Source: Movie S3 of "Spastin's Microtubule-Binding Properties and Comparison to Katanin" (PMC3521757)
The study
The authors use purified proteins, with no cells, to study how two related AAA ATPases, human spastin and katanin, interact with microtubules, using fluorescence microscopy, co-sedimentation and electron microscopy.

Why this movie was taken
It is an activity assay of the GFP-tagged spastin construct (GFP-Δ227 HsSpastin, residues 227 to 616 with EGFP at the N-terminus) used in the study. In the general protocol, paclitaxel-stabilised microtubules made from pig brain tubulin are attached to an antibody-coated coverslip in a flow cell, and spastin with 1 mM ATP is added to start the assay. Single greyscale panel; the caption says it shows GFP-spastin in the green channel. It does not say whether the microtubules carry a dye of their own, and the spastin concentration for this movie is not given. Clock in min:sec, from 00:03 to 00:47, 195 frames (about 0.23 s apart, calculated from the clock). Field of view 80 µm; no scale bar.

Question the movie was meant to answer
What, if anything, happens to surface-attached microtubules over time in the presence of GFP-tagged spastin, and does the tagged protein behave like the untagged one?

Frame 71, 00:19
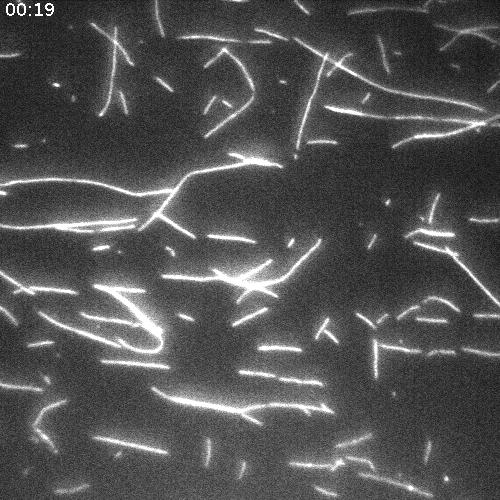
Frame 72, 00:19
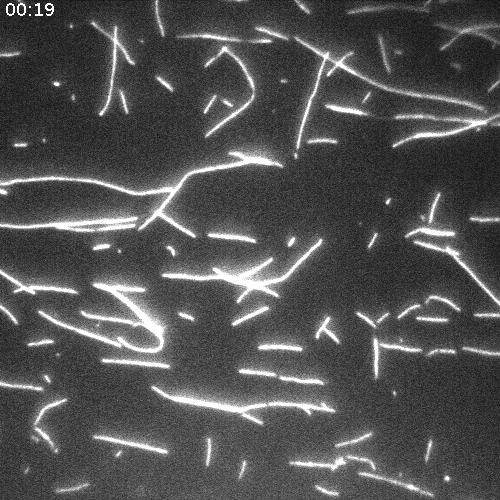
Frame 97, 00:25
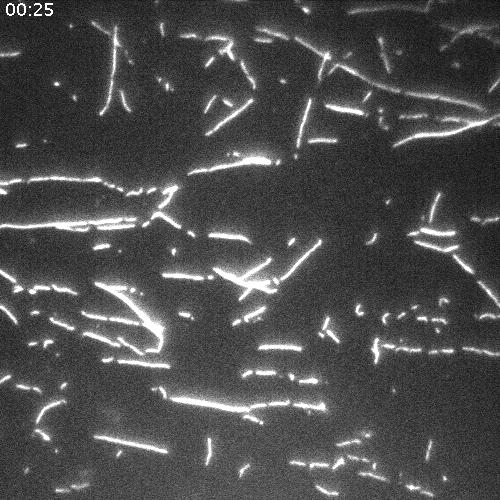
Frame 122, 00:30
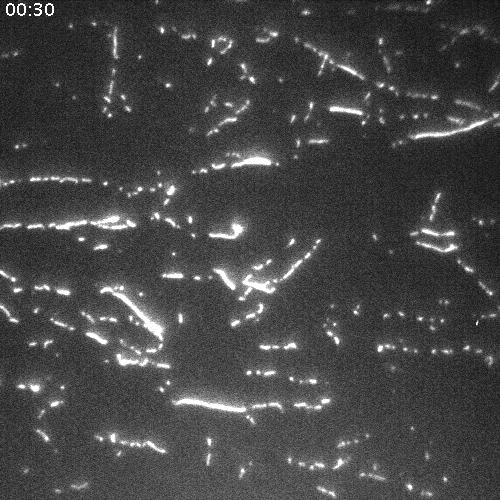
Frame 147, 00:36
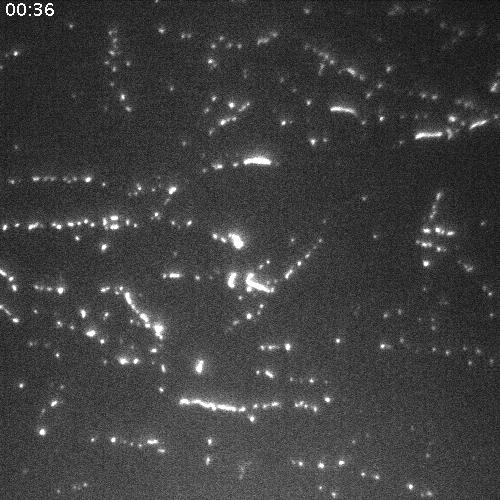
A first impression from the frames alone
A long lag, then near-simultaneous failure of most microtubules. Frames: filaments are fully decorated at 00:03, yet only scattered gaps open up to about 00:19. After about 00:21 breaks become widespread, and straight filaments intact until about 00:27 each gain several breaks within 2 to 3 s. Independent random cutting at a constant rate would give a steadier rise from the start. Inference: each wall may need many tubulins removed locally before it fails, so hidden damage reaches a threshold at a similar time everywhere. Cooperative spastin assembly or rising local enzyme are rivals. Spastin signal does not visibly rise on unclipped filament before failure, which weakens simple accumulation but does not exclude a change in oligomeric state.

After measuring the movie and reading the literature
Microtubules resist the cutting enzyme, then break up
Microtubules coated with the cutting enzyme spastin stay mostly whole for the first 15 seconds filmed, then break at a rate that climbs for about 10 seconds and levels off, a delay the authors already name and plot.

What causes the delay is untested here: dyed tubulin, a spastin series, pre-binding without ATP and electron microscopy would be needed, and no other movie repeats the condition.

Spastin is an ATP-driven enzyme that cuts microtubules. The filaments are already coated with GFP-spastin in the first frame, yet cutting is rare for about 15 s. That lag is real: 43 of 52 traced segments are unbroken at 19.1 s, and only 10 of 231 breaks come before 18.9 s. The rate then climbs from 3 to 12, 27 and 43 per 1000 µm·s and levels at about 40-70. A constant rate fits far worse than a ramp or multi-hit curve. Synthetic gaps of 0.32 µm were found in 107 of 120 trials, but gaps of 0.16 µm in only 6 of 120, so very small cuts would be missed. The microscope was refocused at frames 70-73, which may sharpen the onset, but the rise continues for ten seconds, also in the dimmest filaments.

Two parts are overstated. Failure is not near-simultaneous: the best 5 s window holds 25 of 52 first breaks. Some late filaments do break three times within 3 s (5 of 13), but chance predicts about 4; that test is small. Over all filaments no burst is detected (p=0.61). The data fit a rising risk shared by the field.

Does hidden damage explain it? Bound GFP does not rise during the lag; apart from a defocus dip to 0.87 it stays within 0.94-1.03 of its start. That weakens simple accumulation but not assembly into active rings. Before a gap, median signal falls to 0.92 at 2.3 s, yet only 23 of 86 sites are then clearly below controls, 28 of 86 drop abruptly, and away from other gaps the median is 0.965. I therefore withdraw any general claim of slow wall erosion. Damage, assembly or both remain open; enzyme or ATP mixing is less likely but unexcluded.

The source paper already reports the main point: its caption names the pre-severing time followed by rapid severing, and Figure S2 plots a lag-based rate against spastin concentration. Its Discussion favours diffusion, a critical dimer and fast hexamer assembly. A later paper describes nanodamage preceding visible severing. Katanin shows slow loss with no burst, and filaments in the single-molecule spastin movie are still present after 6 min. The finding is known; what is left is per-site timing from one GFP-only movie.

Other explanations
1) Cooperative oligomer assembly on the microtubule (the authors' model). For: 150-250 nM threshold and steep Figure S2; Figures 12-13; shared rising rate with flat total GFP. Against: nothing measured, but oligomeric state is invisible here. About 45%. 
2) Hidden multi-hit damage to a threshold (first reader). For: Weibull and gamma beat constant rate; later papers report nanodamage. Against: no clear GFP loss in the lag (bleaching and exchange could mask it); most break sites show no distinct dimming 2.3 s before; logistic ramp fits slightly better. About 40%, compatible with 1. 
3) Rising free enzyme or ATP after flow-in. For: mixing time unknown, ATP invisible. Against: bound signal flat from the first frame; break time not significantly related to x or y (rho -0.24, p=0.09; 0.18, p=0.21). About 12%. 
4) Refocus, saturation or gap-size artefact alone. Cuts below about 0.3 µm are missed, so onset is somewhat late, but a rise lasting 10 s is not explained. About 3%. 
5) Light damage alone: unlikely, since the paper reports no severing without spastin, without ATP or with E442Q.

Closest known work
Nearest: PMC3521757 (source, opened): same lag, named and plotted against concentration; left as new only per-site timing from one movie. Its ref [8], credited with the lag measure, was not returned by searches 8 and 16 and not opened. PMC13229199 (opened, passages): severing enzymes extract tubulin, leaving nanodamage that EM but not light microscopy shows and that can become visible severing; same proposed mechanism, focus on repair and EB1. It credits Vemu 2018 (PMC6510489), not available. PMC6618852 (opened, passages): katanin depolymerisation, cooperativity exponent near 4 in concentration on tail-less microtubules; no lag found. PMC8369831 and PMC11695996 (opened by keyword): no severing lag found.

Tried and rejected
Refocus artefact alone; saturation (dimmest third the same); spatial wave (x, y not significant); straightness (rho 0.03, p=0.85); bursts beyond chance (p=0.61 all filaments, 0.33-0.44 late ones); early weak spots (ratio 1.00). Kept as a weak effect: brighter filaments are half-gapped later (rho 0.32, p=0.02; perhaps bundles), and longer ones break first sooner (rho -0.42, p=0.002), as expected if chance breaks add up with length. My earlier claim that sites in general dim over 3-5 s did not survive per-site counting.

